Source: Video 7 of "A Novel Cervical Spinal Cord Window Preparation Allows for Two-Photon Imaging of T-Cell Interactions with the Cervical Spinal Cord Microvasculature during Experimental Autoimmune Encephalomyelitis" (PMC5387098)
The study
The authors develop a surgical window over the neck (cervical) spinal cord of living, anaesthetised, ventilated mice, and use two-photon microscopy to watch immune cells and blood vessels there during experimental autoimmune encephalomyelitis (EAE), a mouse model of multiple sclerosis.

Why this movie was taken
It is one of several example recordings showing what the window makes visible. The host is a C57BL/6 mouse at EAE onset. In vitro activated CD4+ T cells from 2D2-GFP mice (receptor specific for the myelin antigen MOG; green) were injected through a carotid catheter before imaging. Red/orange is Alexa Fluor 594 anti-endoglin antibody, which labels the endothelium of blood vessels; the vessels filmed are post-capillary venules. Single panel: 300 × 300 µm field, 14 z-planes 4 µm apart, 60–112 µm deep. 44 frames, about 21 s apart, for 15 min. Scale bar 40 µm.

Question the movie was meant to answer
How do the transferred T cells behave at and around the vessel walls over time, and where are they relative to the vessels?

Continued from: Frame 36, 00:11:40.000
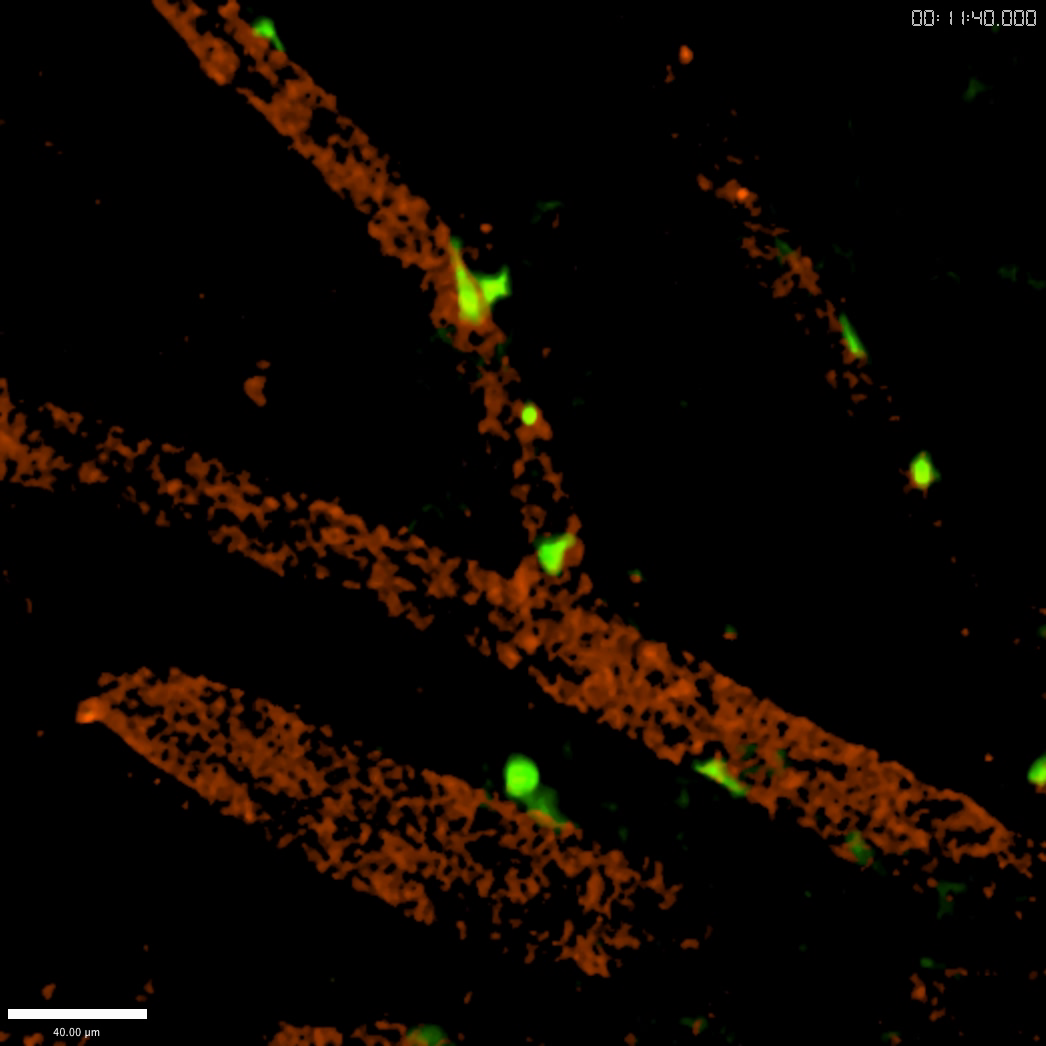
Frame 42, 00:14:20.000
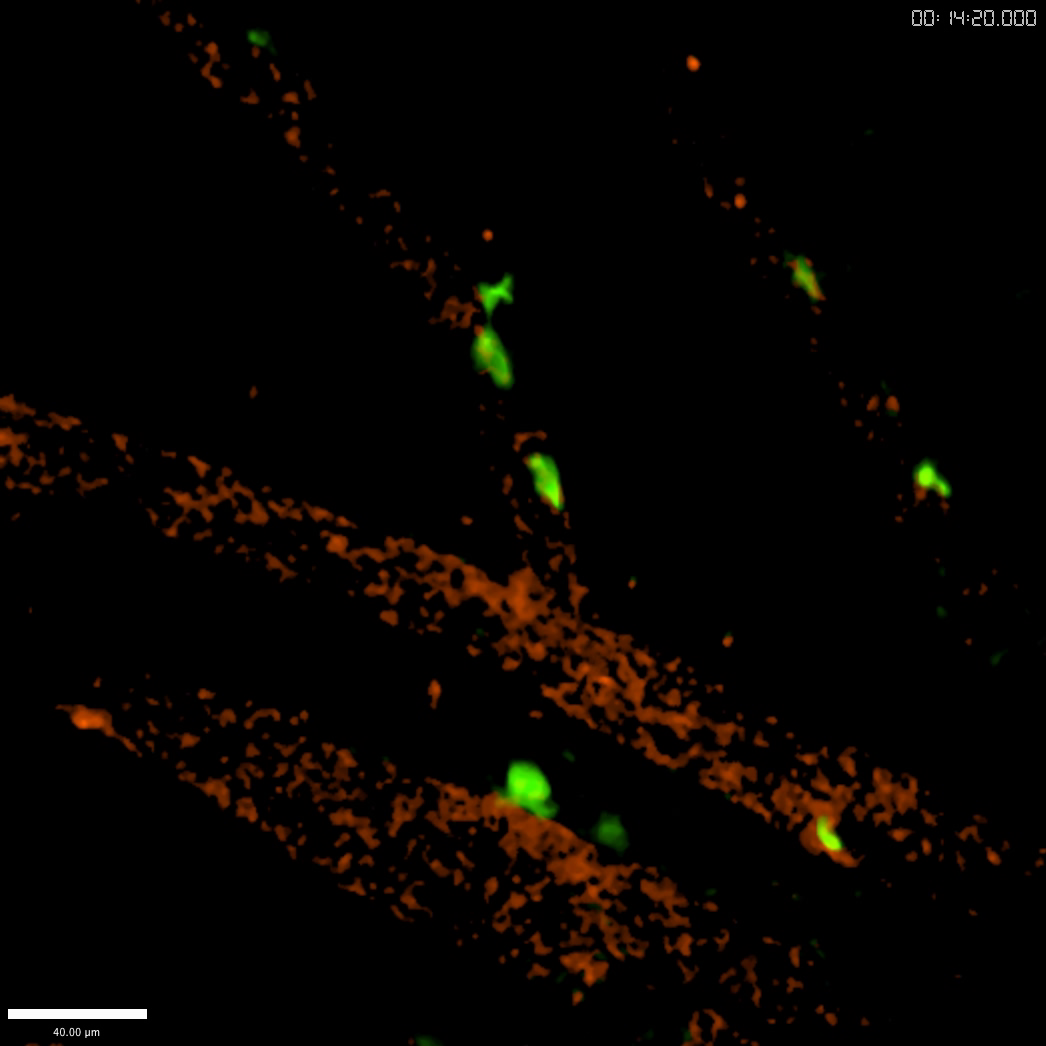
The T cells are sorting themselves into separate crawlers, which clarifies two ambiguous contacts. In the upper venule, the bright body slides about 20 µm along the wall while the branched piece outside stays put, joined only by a thin strand. This favours a luminal crawler passing a perivascular cell over one cell completing diapedesis. Beside the lower venule, the two lobes come apart: one rounds up in place and the other moves about 20 µm along the outer wall. I was therefore probably wrong to call this one cell; shed cytoplasm is less likely.

The newly arrived cell polarises and crawls about 20 µm away from the venule mouth, probably against flow, meeting the small GFP spot coming the other way. The right-hand thin cell continues its retreat at about 9 µm/min, while the central edge cell quickens to about 13 µm/min. Such mixed directions fit active, integrin-based crawling. At 13:00, after a one-minute gap between stacks, the cells in the upper and right-hand venules all lacked signal for one frame and then returned while those lower down stayed visible, so sudden loss or arrival is weak evidence for detachment or capture. No complete crossing is evident.

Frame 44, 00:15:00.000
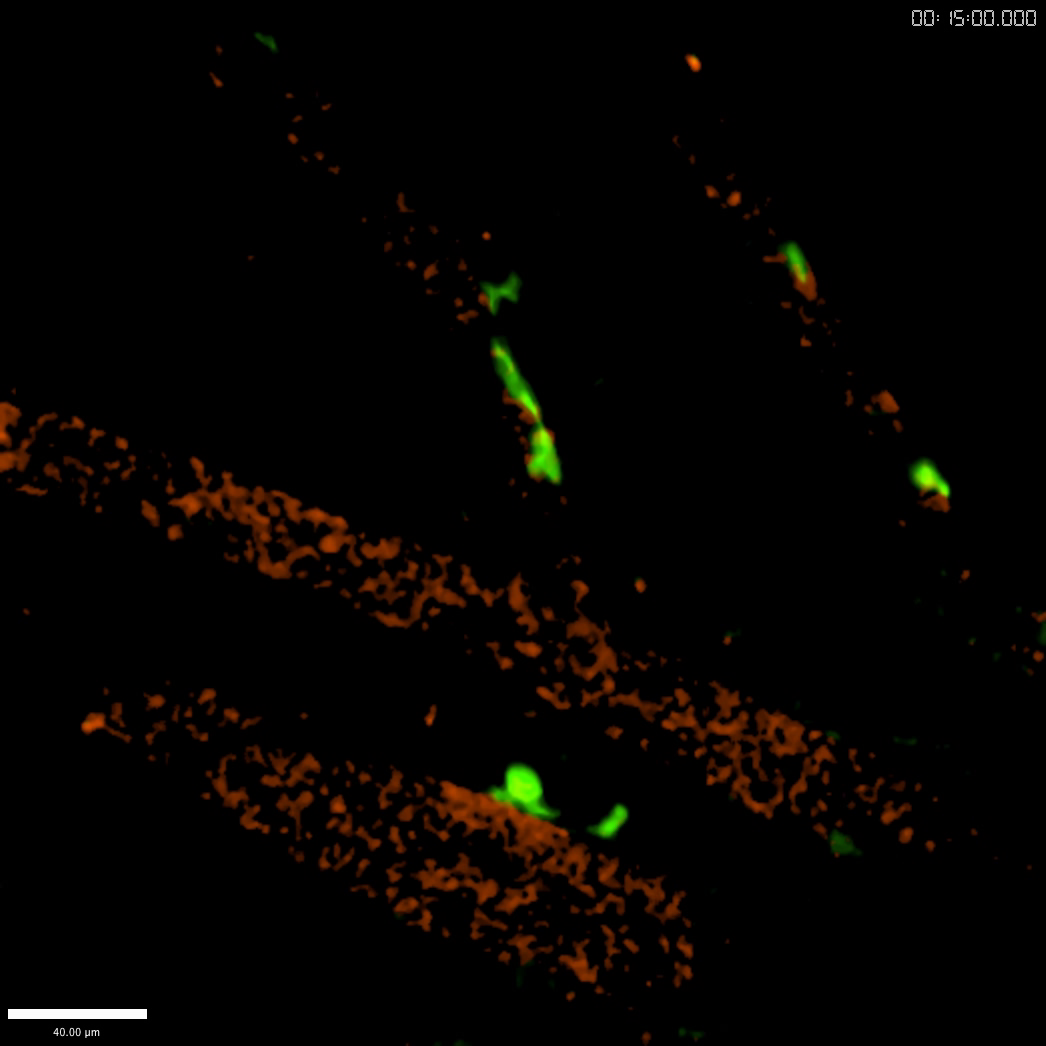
The upper venule T cell has now pulled free of its branched neighbour. The connecting strand is gone and a clear gap remains, so these were almost certainly two cells, a luminal crawler leaving a probable perivascular cell, rather than one cell completing diapedesis. The crawler stretches along the wall and advances about 9 µm in 40 s, while the newly arrived cell creeps about 7 µm toward it until they touch. Opposing movement in one vessel argues again for active crawling, not passive drag.

Beside the lower venule, the rounded cell stays put with a thin foot lying along the wall, probably anchored on its outer face; its separated partner turns from round to elongated, as a motile cell would. The right-hand thin cell keeps retreating at about 7 µm/min. The central edge cell fades outside the endoglin outline, but by now most of that outline has itself been lost, so this is no proof of exit.

Over 15 minutes, arrest, release, crawling and reversal are well supported, whereas no complete crossing was seen.

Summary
The inflamed post-capillary venules act as a controlled gateway: in other studies, endothelial VCAM-1 and ICAM-1 let integrins capture T cells, hold them and support crawling before any crossing. At 00:00 about a dozen MOG-specific 2D2-GFP cells already line the venules. Up to 07:40 a file of them crawls along one edge of the central venule, mostly at 10-25 µm/min, probably with flow; soon after, a cell at the field edge doubles back to meet the next crawler. The branch-point cell stays anchored, then creeps by 07:40 and is fully released by 09:40; after 11:00 it disappears, its fate unknown. One right-hand cell stays arrested throughout, while its partner approaches, then retreats from about 08:00. A new cell appears at the mouth of the upper venule at 10:20, then crawls away from it. Beside the lower venule, two probable perivascular cells remodel outside the wall and separate by 14:20. By 15:00 the upper luminal crawler has left its branched neighbour. Arrest was therefore often reversible, and crawling did not visibly lead to crossing.

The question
The movie answers behaviour clearly and location only partly. T cells hold still, crawl, pause, reverse and release, as comparing 00:00, 04:00, 07:40 and 09:40 shows; capture from blood is inferred from one sudden arrival. Most follow the endoglin-labelled wall and are probably luminal. Cells beside the upper and lower venules lie at least partly beyond it and are probably perivascular, best seen at 00:00, 04:00 and 15:00. No complete crossing was seen. Depth is probably collapsed, and 20-second sampling, with a one-minute gap after 12:00, can miss rapid attachment or loss. Endoglin signal drops steeply from 07:20, recovers only in part and is mostly gone by 15:00, so late inside-or-outside calls and disappearances are weak evidence. Blood flow was not visible.

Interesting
First, the upper luminal cell lingers beside a branched outer cell for much of the recording before leaving. This could mean local chemokine or antigen cues at an exit site, or coincidence; T-cell passage across this barrier is reported to depend on activation rather than antigen specificity (PMC6970977), which makes antigen the less likely cue. The pairing is clear, its meaning uncertain; perivascular macrophage labelling, z-resolved imaging and MHC class II blockade could test it.

Second, crawlers in one venous network move in opposite directions, and at least one clearly reverses. Active motility is likely; upstream crawling is only probable, though T cells in other spinal cord recordings crawled both with and against flow, and less without ICAM-1 and ICAM-2 (PMC6970977). A plasma tracer would show flow, and LFA-1 or ICAM-1/2 blockade should reduce crawling.

Third, central-venule crawlers repeatedly use the same edge, while one right-hand cell stays put for 15 minutes. Adhesion molecules or chemokines may be patchy along the wall. The pattern is visible, but few cells and projection limit confidence. Mapping VCAM-1, ICAM-1 and chemokines against cell tracks, with non-myelin-specific T cells for comparison, could separate endothelial from antigen-specific effects.

